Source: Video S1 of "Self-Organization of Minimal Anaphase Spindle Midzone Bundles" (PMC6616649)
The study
The authors mix purified proteins in a cell-free assay, with computer simulations alongside, to ask how the microtubule crosslinker PRC1 and the plus-end-directed kinesin KIF4A affect dynamic microtubules. Both proteins are found at the central spindle in anaphase.

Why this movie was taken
It is the basic experiment with both proteins present. There are no cells. Human PRC1-Alexa546 (20 nM, green), human KIF4A-mBFP (50 nM, blue) and pig brain Alexa647-tubulin (12.5 µM, red) are mixed with GTP and ATP. Microtubules nucleate in solution after a shift to 30°C and are not attached to the glass; methyl cellulose keeps them near the surface. Single panel, three-colour TIRF microscopy. Tubulin and KIF4A were recorded simultaneously and PRC1 separately, so moving objects may show colour offsets. One frame every 18 s; the printed clock runs from 0 to 37 min, given as time after starting nucleation. Scale bar 10 µm.

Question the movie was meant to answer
Starting from a mixed solution, how do microtubules become arranged over time with PRC1 and KIF4A present, and where are the two proteins located?

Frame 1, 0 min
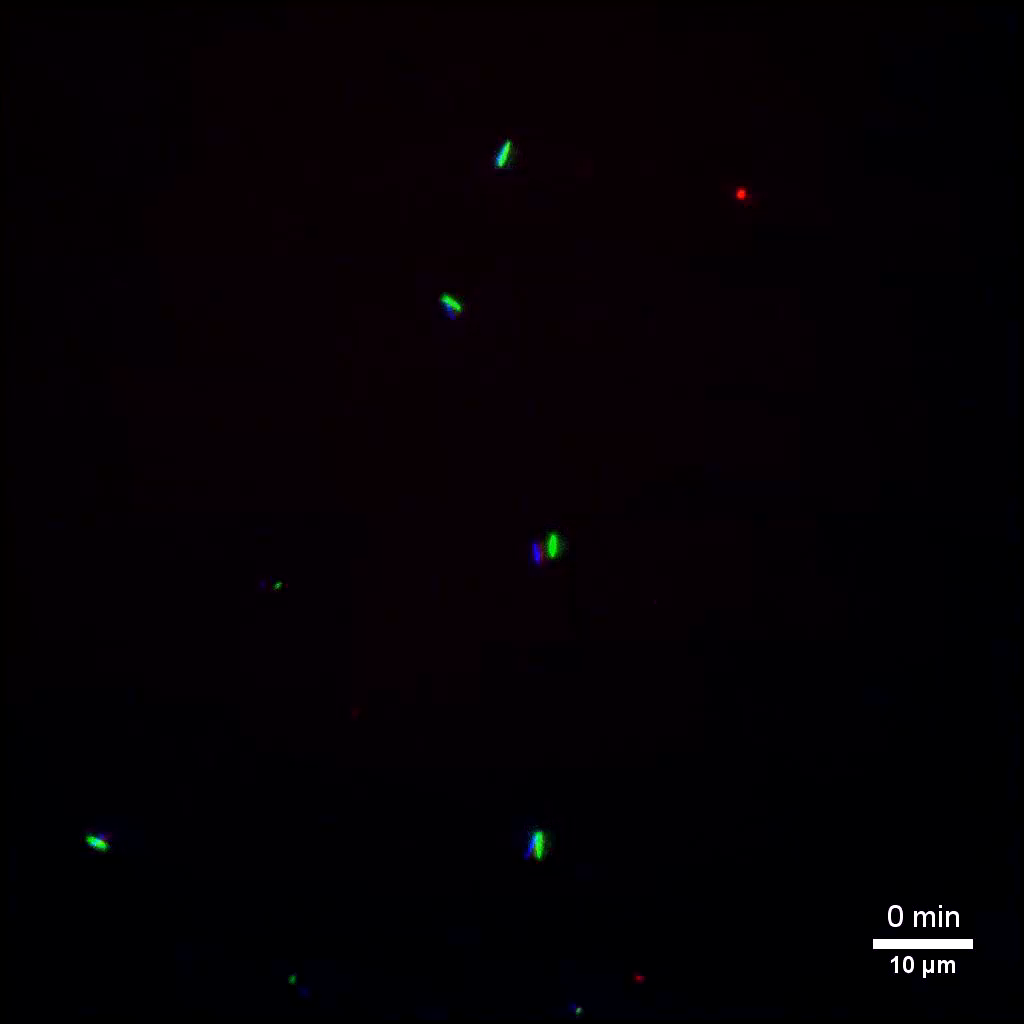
Purified tubulin is just beginning to polymerise, and PRC1 and KIF4A are already on the first filaments. Tubulin uses GTP to build polar microtubules whose plus ends grow fastest. PRC1 is a dimer that, in other work, prefers to crosslink antiparallel microtubules. KIF4A binds PRC1, uses ATP to walk toward plus ends, and slows or stops growth there; in antiparallel overlaps it can also slide the microtubules apart. PRC1 resists overlap loss, so in anaphase cells the pair helps set the size of central-spindle overlaps. Here nothing is tethered and no centrosome or chromosome gives directions, so the experiment asks what order these activities create by themselves.

At this point the solution holds only a few isolated rods, about 2–3 µm long, while most tubulin is presumably still soluble. PRC1 lines each rod strongly and KIF4A forms a matching streak beside it; the sideways gap reflects rods drifting between the separate exposures, not two distinct structures. PRC1 along the whole visible rod suggests these are already small crosslinked bundles, probably mostly overlap, though polarity cannot be seen. Tubulin is faint on them, with little microtubule visible beyond the PRC1. The bright tubulin spots lacking both proteins are probably aggregates. No larger network connects the rods yet.

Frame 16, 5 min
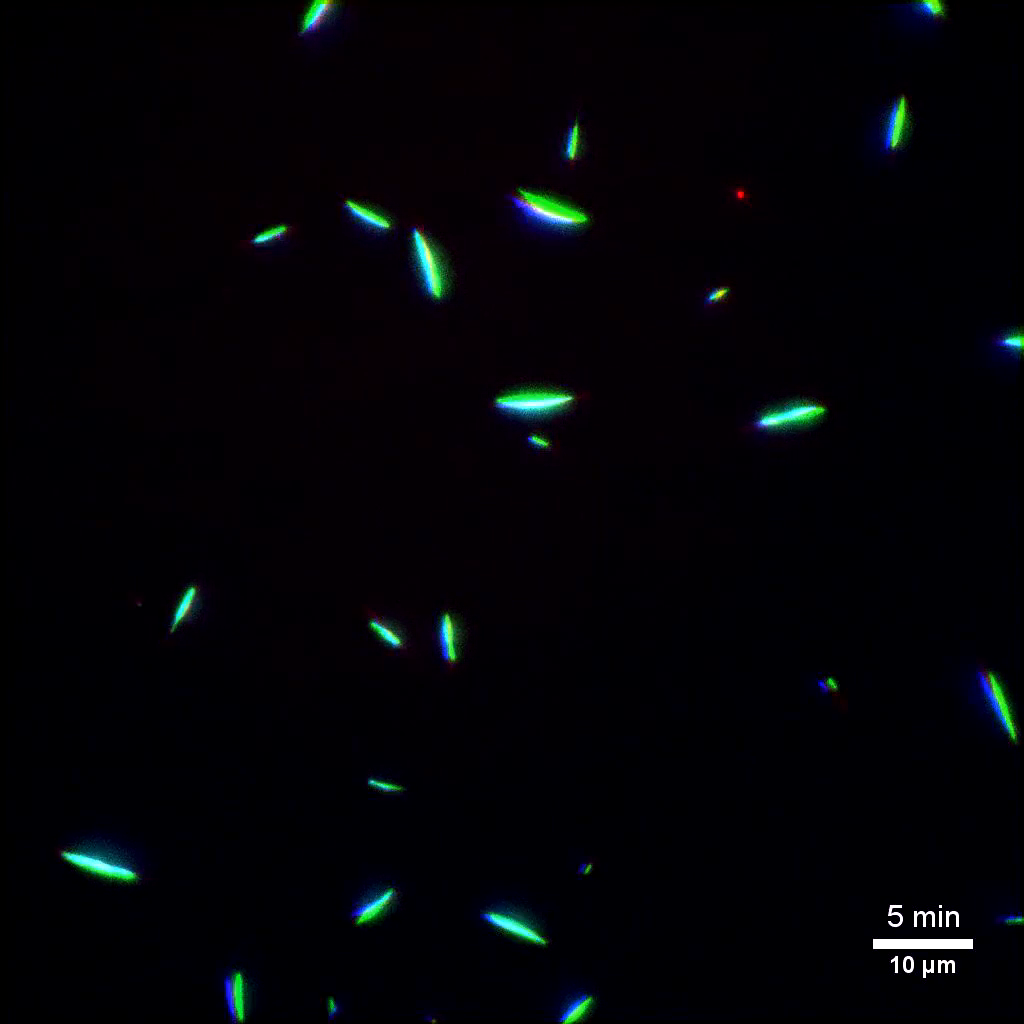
The microtubule population is growing through both nucleation and elongation, and PRC1 crosslinks it into separate, compact bundles. The first rods of about 3 µm have become bundles of roughly 7–8 µm, lengthening fastest in the first couple of minutes. KIF4A restraining plus ends could contribute to the slowdown, though falling free tubulin is another possibility. Short new bundles keep appearing among them, so lengths now vary with age; some may have drifted in rather than nucleated here.

The older bundles also gain PRC1, KIF4A and tubulin signal and taper toward both ends. They are therefore probably recruiting more microtubules, with the most filaments overlapping in the middle. PRC1 and KIF4A still span nearly the whole length, and only faint tubulin reaches past some tips. If the overlaps are antiparallel, there is no clear sign yet of sliding exposing long single-polarity arms. The bundles drift and rotate as straight units, and neighbours have not joined into a network.

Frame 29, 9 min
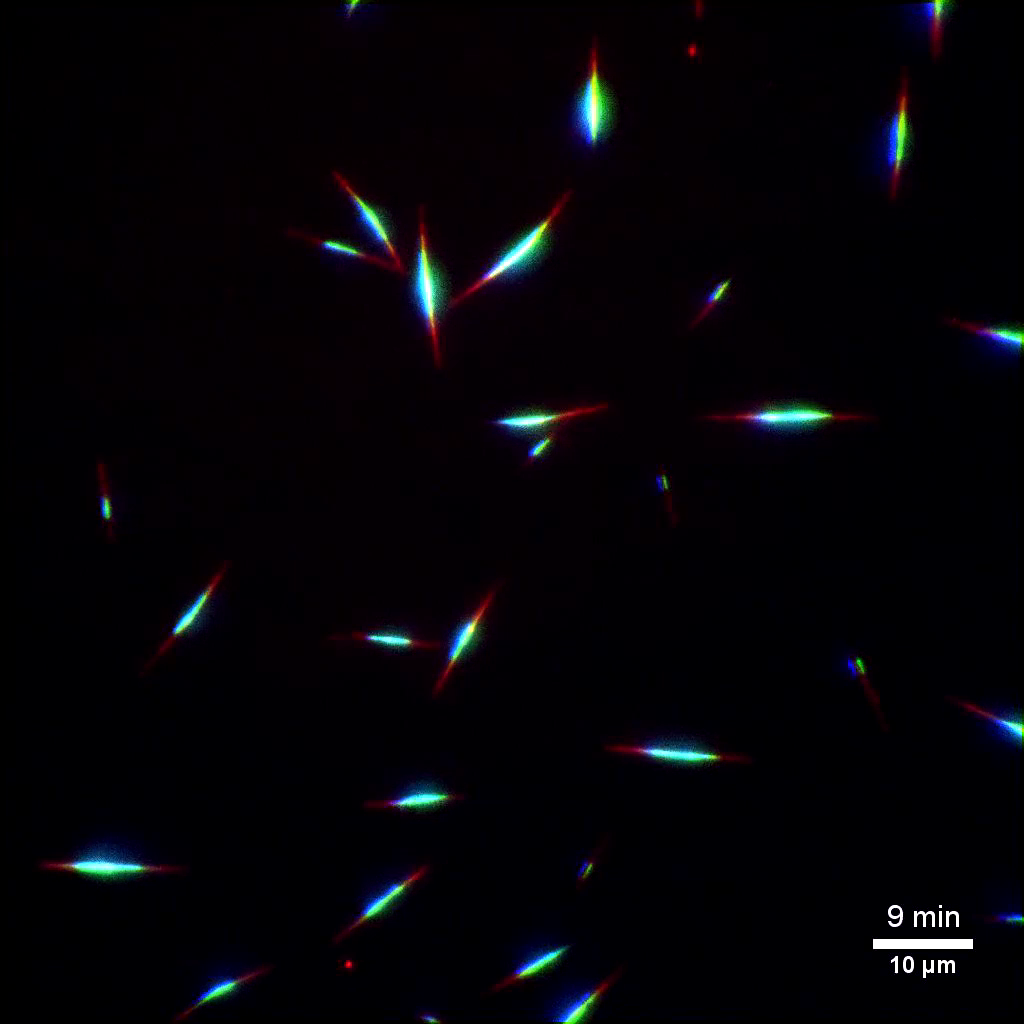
The bundles now reorganise into three parts: a central PRC1/KIF4A overlap flanked by arms of microtubule without either protein detectable. From about 6 min, tubulin-only arms emerge and keep lengthening. Larger bundles roughly double to 14–16 µm while their PRC1 zones stay near 7 µm, and smaller ones reach about 12 µm around zones of about 5 µm, so nearly all the added length lies outside the overlap.

Arms alone do not show sliding. In this study's movie of PRC1 without KIF4A, bundles also grow arms poor in PRC1, as expected if ends simply polymerise beyond a crosslinked centre. Here KIF4A may walk toward plus ends held in the middle and push minus ends outward while plus-end growth replenishes the overlap, but growth at the outer ends would look the same. The lack of KIF4A on arm tips does not settle it, because KIF4A needs PRC1 to be recruited to microtubules (PMC6200392). Old and young bundles sprout arms together, so a change in the shared solution may contribute.

Some bundles have mainly one arm, possibly because the two polarities are unequally represented. Neighbouring arm tips now come close or touch, but it is unclear whether any are linked.

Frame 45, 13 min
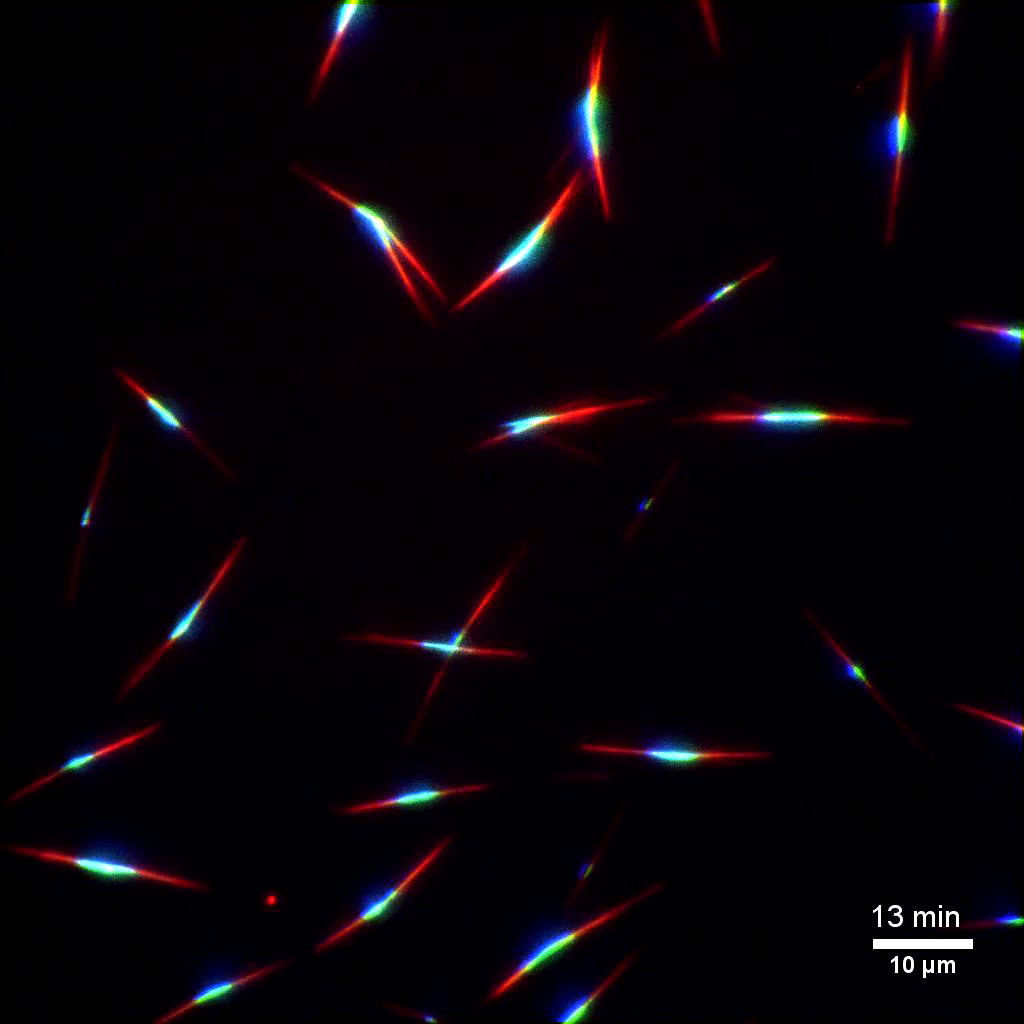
The larger antiparallel overlaps now begin to shrink as the arms lengthen, the first sign here that KIF4A sliding is pulling ahead of plus-end growth. Many bundles reach about 15–23 µm, while the larger PRC1/KIF4A zones shorten from about 7 µm to 5.5–6.5 µm; zones that were near 5 µm barely change. In the study's movie with PRC1 alone, zones hold their length, typically near 8 µm, so shortening probably needs the motor. This fits PRC1 and KIF4A being gathered at plus ends in the middle with minus ends pushed outward, although polarity is still inferred. Several formerly one-armed bundles now have two arms, so their asymmetry was often transient rather than a fixed polarity imbalance.

Bundles also begin to join. Near 11–12 min, three neighbours whose arms touched combine into one elongated PRC1/KIF4A zone with forked arms, and another pair merges by 13 min. A third pair first meets arm to centre, then crosses at its PRC1 zones. Probably, proteins in one overlap capture another bundle's arm and KIF4A walks along it toward the plus ends, drawing the centres together; chance encounters followed by PRC1 zippering could contribute.

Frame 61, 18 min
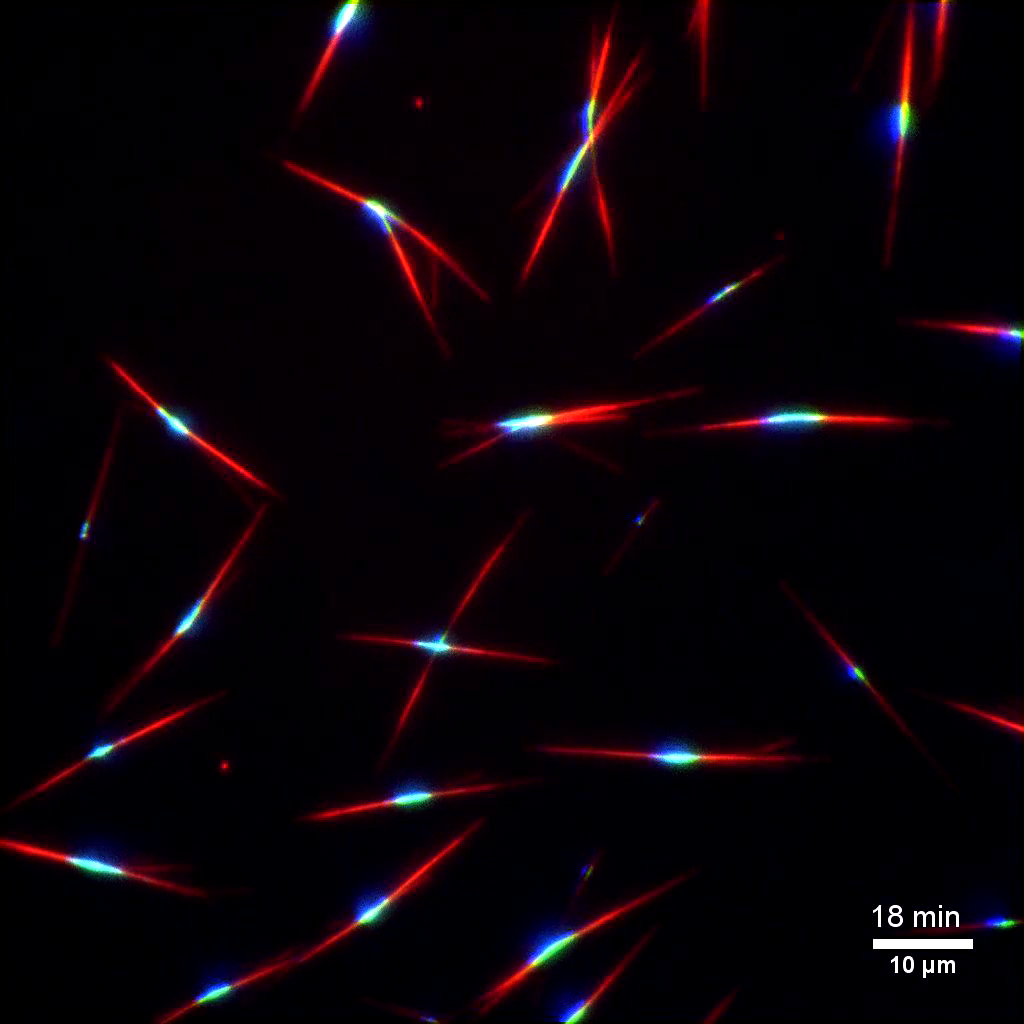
Bundles are now drawing one another in through their arms. The arm of one upper bundle already reached its neighbour's overlap. From about 15 min that bundle's centre moves along its own axis, closing the spacing between overlaps from about 15 to 6 µm in roughly 2 min, while its leading arm emerges beyond the neighbour. This favours KIF4A in one overlap walking along a captured arm over chance zippering. Centres rarely travel like this in the study's movie with PRC1 alone, where arms also cross, which supports a motor. In earlier mergers, the three-bundle group and the crossed pair compact their PRC1/KIF4A into shared centres with radiating arms, like small asters.

In the forked bundle, one arm bows, kinks, then straightens by 18 min, leaving a faint filament between the two arms. Its tip was probably caught while the arm was pushed outward.

Isolated bundles reach about 22–28 µm, gaining roughly 4–8 µm while overlaps lose less than 1 µm. Sliding alone would trade overlap for length nearly one-for-one, so polymerisation must still supply most of this. Some arms fray, as expected without PRC1 crosslinks.

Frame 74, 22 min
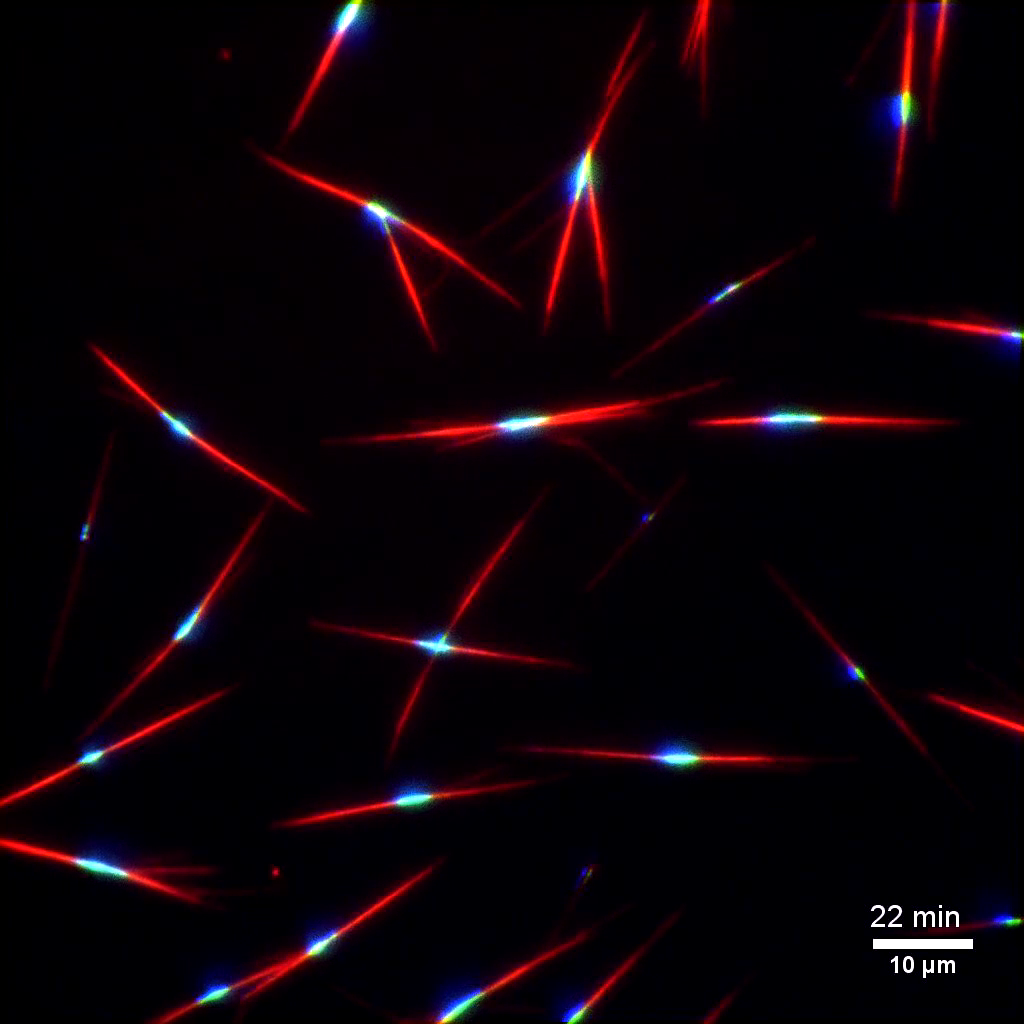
KIF4A and PRC1 now finish fusing the upper pair, probably by walking along each other's microtubules until their plus ends gather in one place. The two PRC1/KIF4A zones, about 6 µm apart at 18 min, slide together into one compact centre about 5 µm long, with arms splayed on both sides. This extends the earlier capture-and-reel sequence to completion.

The same process appears to be under way between two bundles at the lower left. Their centres sit about 18 µm apart, then close to about 12 µm, mostly in a burst around 20–21 min. The upper bundle moves along its own axis while its partner barely shifts, so drift is unlikely. Another bundle nearby travels about 10 µm along its axis, probably pulled by a partner out of view.

Isolated bundles gain about 3–4 µm, yet their overlaps hardly change. Sliding and plus-end growth may be nearly balanced. Alternatively, sliding may have stalled, as it does in another PRC1–KIF4A assay when protein-rich plus ends meet and leave a stable overlap (PMC6200392), with the added length coming from growth at the outer ends. The crossed pair keeps its shared centre as its arms lengthen, so fused centres are stable.

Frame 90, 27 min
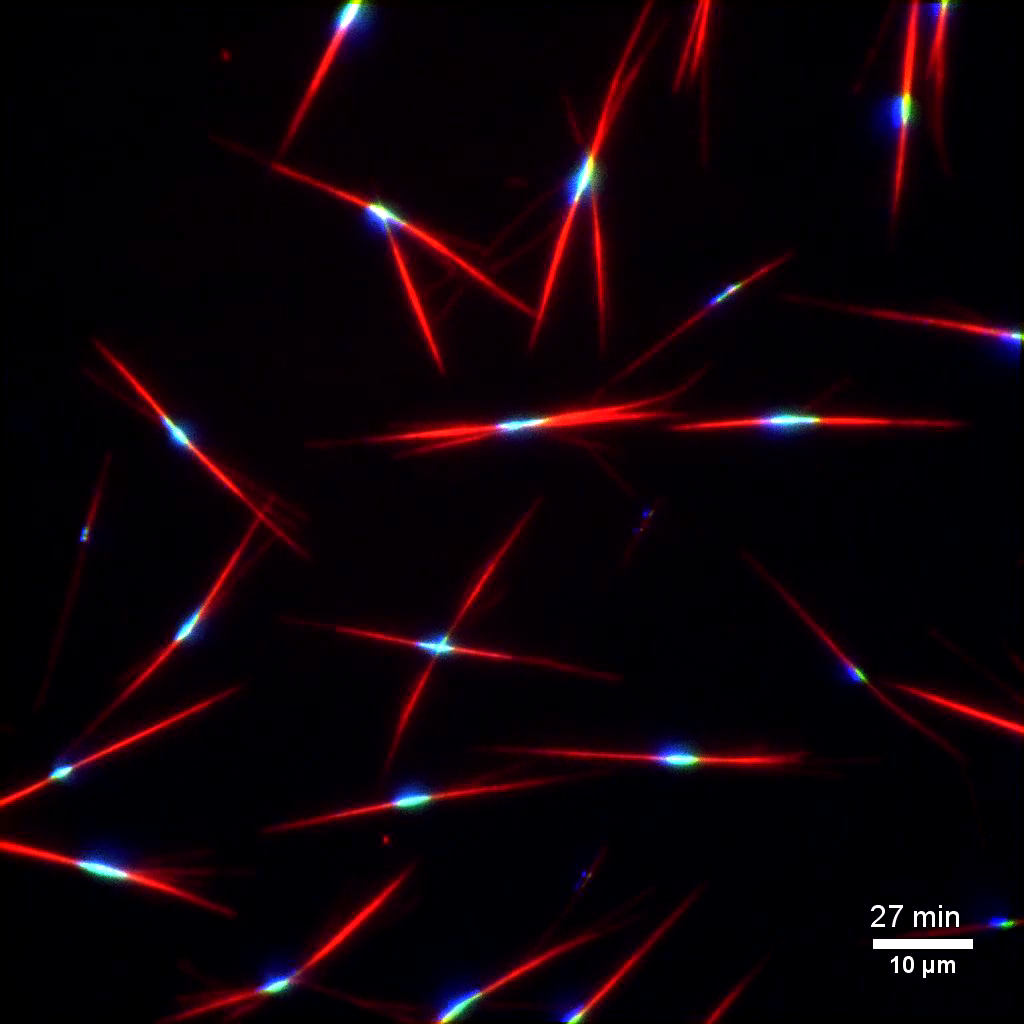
KIF4A and PRC1 now complete the lower-left fusion, probably as motors in each overlap walk along the partner's microtubules until their plus ends share one centre. The two zones close from about 12 to 6 µm within roughly 1.5 min, first mainly by movement of the upper one. They touch in a bent chain near 24.5 min, then become one compact centre between their former positions, with arms on both sides.

Contact between arms does not do this at once. On the left, two bundles' arms, already touching, abruptly swing across each other at 23 min and fray at the crossing. An arm of the forked group reaches an arm of the fused upper pair, and by about 26 min the upper-left bundle's arm tip meets the forked group's opposite arm. None of these contacts gains detectable PRC1 or KIF4A, and the centres hold their spacing. Reeling probably also needs suitable polarity and enough crosslinker and motor at the contact, which an overlap supplies most readily.

Most other centres stay put. Several bundles lengthen by about 2–4 µm with little change in overlap length, so the central zones are stable while polymerisation continues.

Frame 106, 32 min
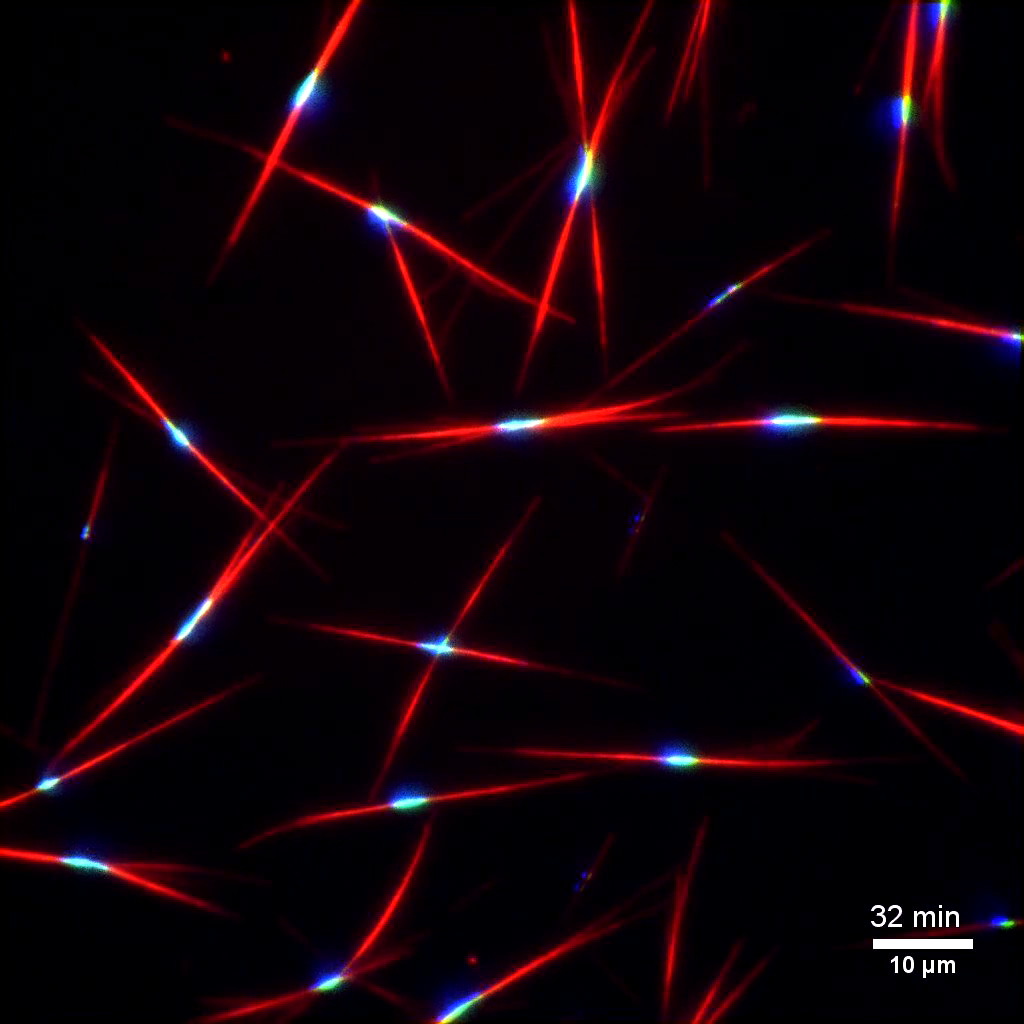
PRC1 and KIF4A keep merging centres late in the assay, including newcomers. Near 30 min a second PRC1/KIF4A zone appears about 4 µm from the centre of the lower of the two left bundles whose arms cross. Within about a minute they form one elongated zone carrying a long new arm. The newcomer was not visible at 29 min, so it probably came from above the thin illuminated layer.

The upper-left bundle, whose arm tip had met the forked group's arm, now slides through that contact along its own axis. It jumps about 6 µm within one 18 s interval, brings the two centres from about 20 to 13 µm apart by 29 min, then backs up about 4 µm by 32 min. The forked centre stays put. KIF4A may be pulling at the crossing, although neither protein is detectable there; release of a snagged distal arm or drift is possible, and the retreat suggests a weak link.

At the bottom, one centre moves about 5 µm toward its neighbour, narrowing their gap from about 18 to 13 µm. One of its arms meets the overlap of the bundle above and bows, probably compressed between that obstacle and the moving centre. The approach may be reeling by the neighbour.

At right, an arm now reaches a small overlap without visible reeling, so such contact may not suffice immediately. Elsewhere arms lengthen modestly around nearly constant overlaps.

